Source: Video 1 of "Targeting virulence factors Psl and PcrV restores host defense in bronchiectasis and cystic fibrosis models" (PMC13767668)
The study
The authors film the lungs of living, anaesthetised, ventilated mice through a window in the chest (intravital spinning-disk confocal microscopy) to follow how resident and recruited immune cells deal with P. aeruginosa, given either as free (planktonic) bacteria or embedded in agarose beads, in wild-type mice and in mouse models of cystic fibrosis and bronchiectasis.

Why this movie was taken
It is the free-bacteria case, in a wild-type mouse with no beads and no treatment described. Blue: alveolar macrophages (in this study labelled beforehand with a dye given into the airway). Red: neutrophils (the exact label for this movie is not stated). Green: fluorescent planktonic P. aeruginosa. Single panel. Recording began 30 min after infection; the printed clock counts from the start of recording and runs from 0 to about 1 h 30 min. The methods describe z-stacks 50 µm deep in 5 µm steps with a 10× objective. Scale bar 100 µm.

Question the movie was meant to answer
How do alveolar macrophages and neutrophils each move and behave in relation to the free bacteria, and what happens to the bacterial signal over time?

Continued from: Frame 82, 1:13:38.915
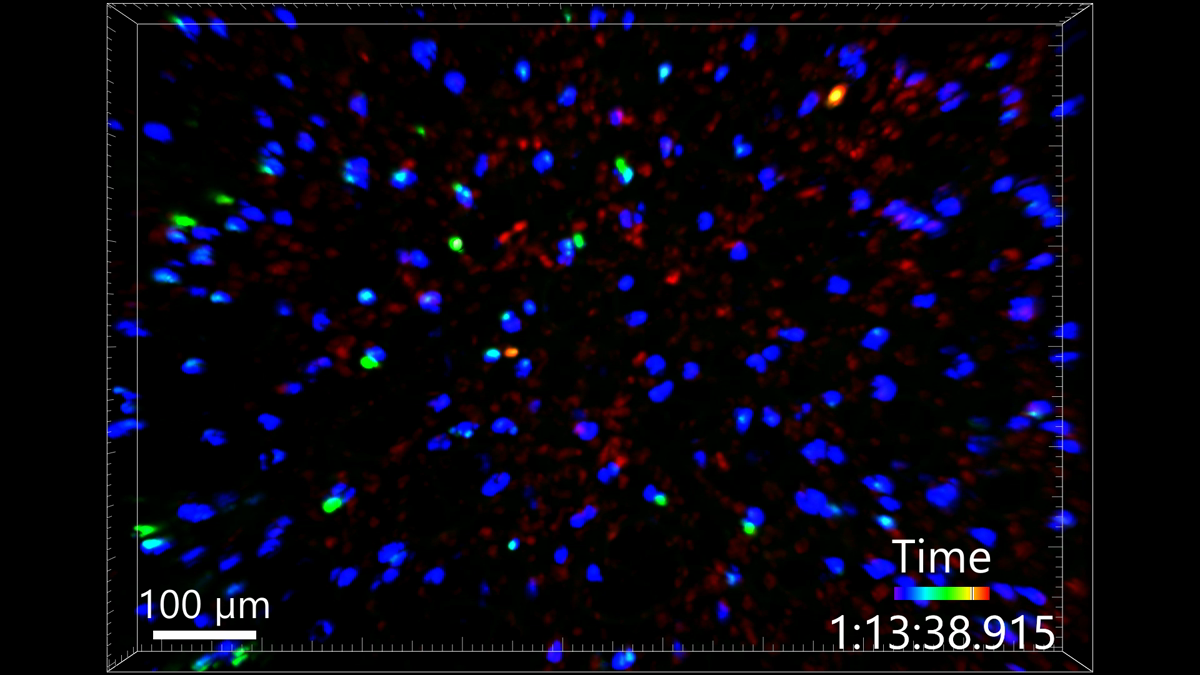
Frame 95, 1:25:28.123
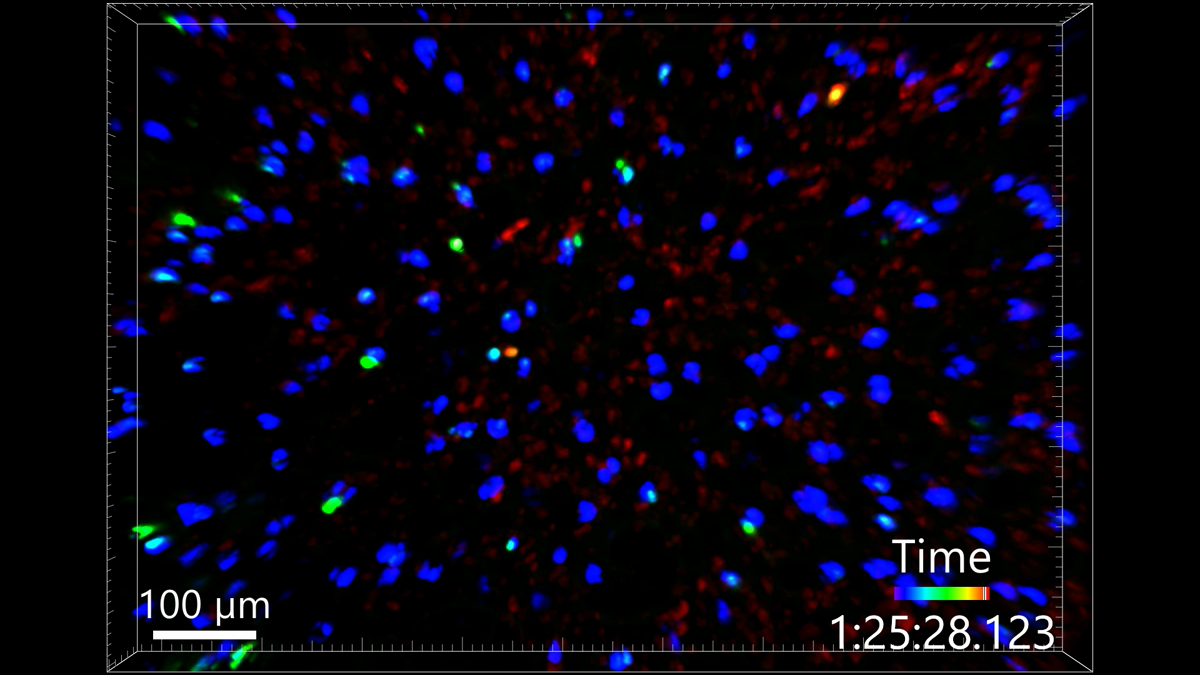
Macrophages take in more of the bacteria beside them, while most neutrophil contacts come apart. Below centre, a bacterial patch that sat at the edge of a macrophage lies over the cell by about 1:20 and stays there, consistent with engulfment. In the upper centre, the outer part of the two-part bacterial mass has shrunk to a small dot while the part overlapping the macrophage remains, which also suggests gradual uptake.

The bacteria-carrying macrophage near the right edge loses most of its bacterial signal from about 1:17 but keeps its dye. Degradation is possible, though the neighbouring cells shift and overlap, so a change in depth could contribute.

Neutrophil signal has left several central macrophages, favouring brief contact or passage at another depth. The bacteria-poor macrophage near the right edge keeps its overlap, though fainter. Neutrophils gather and thin repeatedly in the upper right, and the bright one right of centre is gone by 1:15. Both combined-signal spots persist.

Over the whole field, bacterial signal is now only about a third of its starting level, so loss is broad though incomplete. Only about a third of macrophages still carry clear bacterial signal, compared with half at the start, while their number is unchanged.

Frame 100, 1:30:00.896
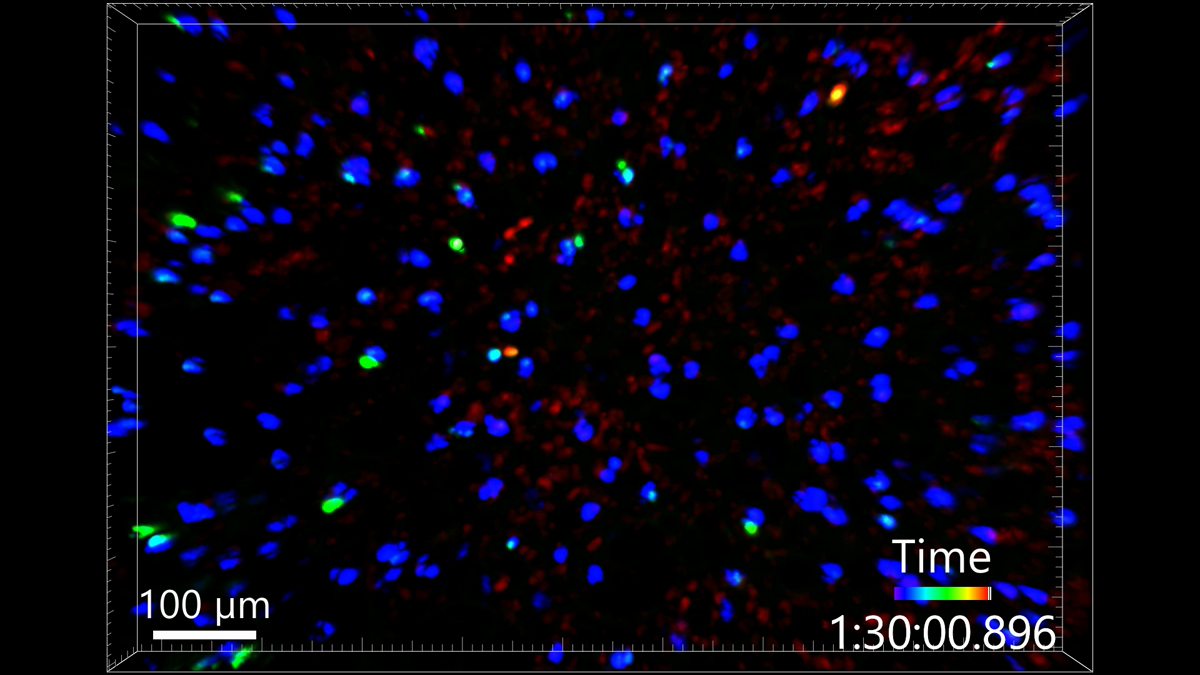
Macrophages remain the stable holders of what bacterial signal is left at the end of the recording, about two hours after infection, while neutrophils keep moving among them. Macrophages barely move. A bacterial signal in one on the far left dims, but the outer dot of the upper-centre mass and both combined-signal spots remain.

A bright neutrophil toward the right appears to travel roughly 25 µm in two minutes and is gone by 1:28. If it is one cell, that speed fits crawling, followed by exit from the imaged volume. The elongated pair gains a third neutrophil spot by 1:29, probably a new arrival that stops or a fragment, away from bacterial patches. In the lower right, neutrophil signal appears on one end of a macrophage by 1:29, and the longer-lived overlap near the right edge persists; neither proves engulfment.

Overall, the movie supports macrophage custody with local uptake, without neutrophil swarming, and with a steady, broad but incomplete loss of bacterial signal to roughly a third of its starting level. Only about a quarter of macrophages now carry clear bacterial signal. The loss fits degradation or quenching in phagosomes with a bleaching contribution, and the movie cannot show whether the retained bacteria are alive.

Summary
Free bacteria in this lung are held mainly by resident macrophages, while neutrophils move around them. By 0:00, 30 minutes after infection, about half of the macrophages already carry bacterial signal and neutrophils are abundant. Fast uptake is known from other work: in mouse lungs, inhaled staphylococci were ingested within minutes, mostly by alveolar macrophages [PMC4237912]. Through 1:30, most macrophages stay near the same neighbours, changing shape and reaching short distances toward adjacent bacteria. Patches without macrophage dye fall by more than half in the first 23 minutes, partly because several gain dye overlap. The clearest capture is central: a macrophage extends a process from about 0:36, touches a patch by 0:38, draws it in and covers it by 0:54, after which that patch dims. Neutrophils gather and disperse over minutes without forming a lasting swarm on bacteria; most overlaps with macrophages are brief.

Bacterial signal falls steadily across the field, by about a fifth at 0:23, a third at 0:35, half at 0:58 and about two thirds by 1:30. The share of macrophages with clear bacterial signal drops from about a half to a quarter, while their number and dye stay constant, so a change of depth is unlikely to explain the loss.

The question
The movie answers it partly. Macrophages are largely sedentary and hold most bacteria, and local gains in overlap, above all the central capture, support uptake. Neutrophils are mixed: about half move within a minute or two, while over a third of spots are still in place after about ten minutes. They are no denser around bacteria than around bacteria-free macrophages, and their signal falls with time. In the paper's early bead movie, by contrast, the area of neutrophil signal rises about fourfold. Whether neutrophils here lie in capillaries or airspace remains unresolved.

Bacterial signal declines progressively but incompletely. That fits uptake followed by degradation or quenching, but projected overlap does not prove ingestion, and fading does not prove killing. Bleaching contributes: the tissue background in the bacterial channel dims too. It is probably not the whole cause, because in the early bead movie the background also dims while the bacterial signal hardly falls over 2 h 45 min, though its bright bead is clipped in display. The movie cannot show whether neutrophils are needed.

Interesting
1. Bacterial patches that overlap macrophage dye lose most of their signal, typically about 85%, whereas patches with little dye overlap, including one at the far upper left, lose far less, even when they start equally bright. This could mean phagosomal acidification or digestion. Moderate confidence in the contrast, because the brightest patches are clipped and some change neighbours; low in the cause. Test with pH-insensitive bacteria, a phagosome pH sensor, viability reporters and uninfected bleaching controls. Three odd bodies need separate treatment: the two combined-signal spots and a round one left of the upper centre, which is bright in all three channels. They stay bright and stay with their surroundings for 90 minutes, so they could be dead or immobile cells or autofluorescent debris rather than active neutrophils with bacteria.

2. The elongated neutrophil pair creeps steadily, staying together, and ends about 65 µm from its start, while the nearby round body moves less than 4 µm. At about 0.7 µm per minute this is slow crawling, perhaps along a vessel or alveolar wall, and not tissue drift. High confidence in the displacement, low in the route. Test with faster imaging and a vascular dye.

3. Near the right edge, a neutrophil spot lies beside a bacteria-poor macrophage at about 1:03, moves onto it by 1:06 and stays, fading slowly, to 1:30. It could be engulfment of a dying neutrophil. High confidence in the persistence of overlap, low in engulfment. Test with high-resolution stacks, apoptosis and lysosome markers, and efferocytosis blockade.

